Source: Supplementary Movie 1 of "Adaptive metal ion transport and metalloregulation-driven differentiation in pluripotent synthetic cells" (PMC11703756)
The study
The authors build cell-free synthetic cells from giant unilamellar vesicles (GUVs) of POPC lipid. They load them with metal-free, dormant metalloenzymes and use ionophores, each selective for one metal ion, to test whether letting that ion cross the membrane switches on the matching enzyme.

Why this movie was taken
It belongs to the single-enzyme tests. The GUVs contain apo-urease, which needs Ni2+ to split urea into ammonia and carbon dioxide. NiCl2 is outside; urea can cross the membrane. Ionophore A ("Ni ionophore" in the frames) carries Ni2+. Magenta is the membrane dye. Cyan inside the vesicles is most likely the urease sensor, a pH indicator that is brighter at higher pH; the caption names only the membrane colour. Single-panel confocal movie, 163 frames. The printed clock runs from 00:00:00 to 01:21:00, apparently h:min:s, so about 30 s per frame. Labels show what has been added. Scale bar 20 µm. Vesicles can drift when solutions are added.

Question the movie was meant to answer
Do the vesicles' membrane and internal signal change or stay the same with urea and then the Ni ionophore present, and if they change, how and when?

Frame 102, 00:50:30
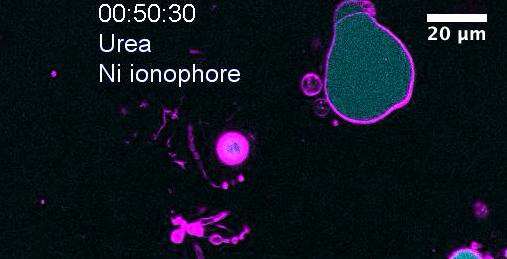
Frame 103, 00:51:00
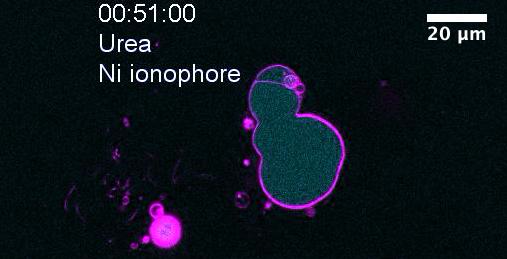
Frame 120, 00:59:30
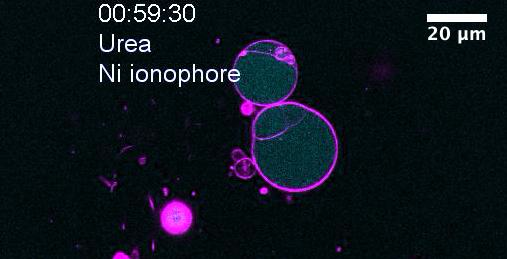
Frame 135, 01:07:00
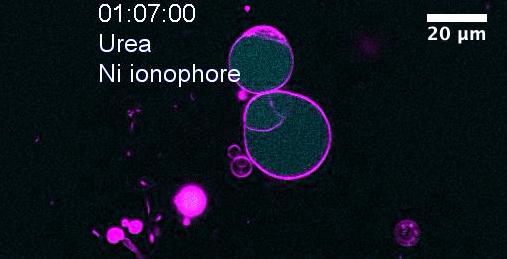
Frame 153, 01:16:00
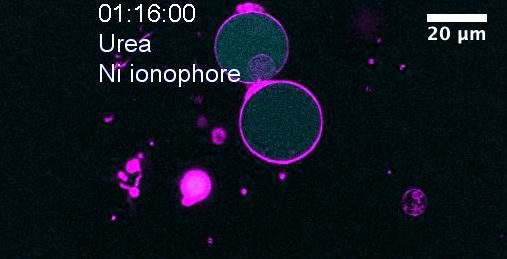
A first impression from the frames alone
The 'division' may be an inner, thin-walled vesicle being expelled through a pore in a thicker outer shell. Seen: at 51 to 53 min a weakly labelled lobe joins the body at a kink where strongly labelled wall meets thin wall. At 55.5 min the strongly labelled wall seems to stop at the neck, while the upper lobe opens through the neck into a pocket bounded by a faint membrane inside the lower outline. The lobe and pocket have similar sensor levels. At about 71 min the pocket runs into the lobe, and by 72 min a larger thin-walled sphere sits outside a smaller, fully closed thick-walled one. Inference: lobe and pocket could be the two halves of one hourglass-shaped vesicle held in a pore of the outer shell, released in two steps, after which the shell reseals. This would account in one picture for the neck position, the pocket, the fast second step, the shape recovery and the extra visible area (membrane previously inside). Established: expulsion of inner vesicles ('birthing') is known in other giant vesicles. Against it: no membrane was noted across the 12 to 13 µm neck at 51 min, so the inner wall would have to be too faint or out of plane. Ordinary fission with folded membrane remains possible.

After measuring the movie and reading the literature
"Dividing" vesicle may be shedding a layer
In one filmed synthetic cell that the authors call incompletely divided, the new vesicle has about half the wall signal of its parent and keeps its contents while the parent leaks, so it may be an inner membrane layer escaping and not a division.

This is one vesicle in the only urease movie, filmed in one plane. The decisive tests, a z-stack, bleaching one lumen and single-bilayer calibration, cannot be run on it. Movies 2 and 3 give no clean repeat.

About 28 minutes after the ionophore a small cap appears on the vesicle, and it ends as two touching spheres. The paper prints the same frames as "incomplete cell division". The first reader proposed that a thin inner vesicle is pushed through a pore in a thicker shell.

What is seen: the daughter's wall has about half the signal of the parent's at the same orientation, for half an hour. Simple fission should give equal walls. The parent's right and upper-right wall falls to about 0.71-0.77 of its early value, a loss close to one daughter wall. But the lower left does not thin, and the bottom falls only about 10%. A whole layer leaving the entire parent is therefore not shown; a patchily thick wall is possible. The thinning starts on the right at frames 103-104 and reaches the neck by about 110, but much of it is a broad fade, not a sharp edge, and it begins at a field jump.

The reader's picture of an inner vesicle already closed at 51 minutes has a difficulty. Lobe and body have identical sensor at frame 103, and no membrane is found between them until frame 109 by a measurement that then finds the arc at 8-14 standard deviations. A tilted membrane out of plane could still hide.

Afterwards the contents part. The lobe holds at 41-44 while the body falls from 45 to 27 and stays flat from frame 146, just after the pocket bursts out at 143-145. A sealed daughter in a leaky shell that closes once it is empty fits this; a pH change could contribute. The pocket's sensor lies between the two and is at times as low as the body's, which weakens the claim that lobe and pocket are one compartment.

In Movie 3 a wall halves as a side vesicle grows, but there the side vesicle is the brighter one, both leak, and lipase is active. Movie 2 shows only lysis.

I favour an inner layer or vesicle leaving an outer shell (0.6), split between sliding out along part of the shell (0.3) and the reader's ready-made inner vesicle (0.3). Fission of an unevenly thick vesicle is the main rival (0.25). Inner-vesicle expulsion is recalled as known, though no open primary report was found. New here are the wall ratio and the sensor divergence. Any role of urease is untested.

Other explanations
A. The reader's exact version: an inner vesicle already closed and distinct at 51 min. For: later compartments; the graded wall fade and the faint arc at 109 could both come from a tilted membrane moving out of plane. Against: lobe and body sensor identical at 103 and no boundary in 103-108; if it had filled the body, sensor-bright fluid could not at once have filled the space outside it from the medium. About 0.3 (the remaining half of the 0.6 above).
B. Fission of one vesicle with folded or patchily thick membrane, so that a thick patch stays on the parent. For: continuous lumen until 108, neck closure, uneven parent wall with a bright fold at lower right before 103, no thinning on the lower left. Against: daughter wall consistently half the parent's (27) and the separate pocket released 15 min later (2). About 0.25.
C. The lobe derives from the small septate cap or neighbour present from about frame 79 that joined the body. For: the cap is there and thin-walled. Against: lumen shared with the body at 103. About 0.1.
D. Mostly focus, orientation or display scaling. For: field jump at 103. Against: lobe/body ratio in the same frames and angle persists for 30 min. About 0.05.

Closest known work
Nearest paper opened: PMC11703756 (source): same vesicle, read as incomplete division. Left as new: wall ratio, uneven parent thinning, sensor divergence and its end at the final release.
PMC10859933 (passages opened): osmotic cycles make inner daughter vesicles and transient pores in GUVs; same ingredients (pores, inner vesicles), but daughters go inward and no expulsion was found in the passages.
PMC9224789 (review, searched inside): no hit for birthing, expulsion or oligolamellar.
Not opened, abstract opening only: PMC8306738, urea-urease budding in phospholipid/fatty-acid GUVs; PMC11267425, a vesicle with a single- and a double-bilayer segment, the closest static picture; PMC7441142, interconnected vesicles made inside a GUV.
Expulsion ("birthing") of inner vesicles is given as known by the first reader and recalled by me; no open primary report was found.

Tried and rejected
The horizontal arc search in a check was swamped by the wall; a check replaces it. Lobe circle fits failed; row profiles used instead. Contour profiles and areas in a check merged with the printed label and are not used. A sensor script failed, rerun in 38. A full membrane-area balance was not made because the shapes are not axisymmetric in one plane. Rejected on review: a clean front at constant speed, loss of a layer all round the parent, and Movie 3 as a repeat.

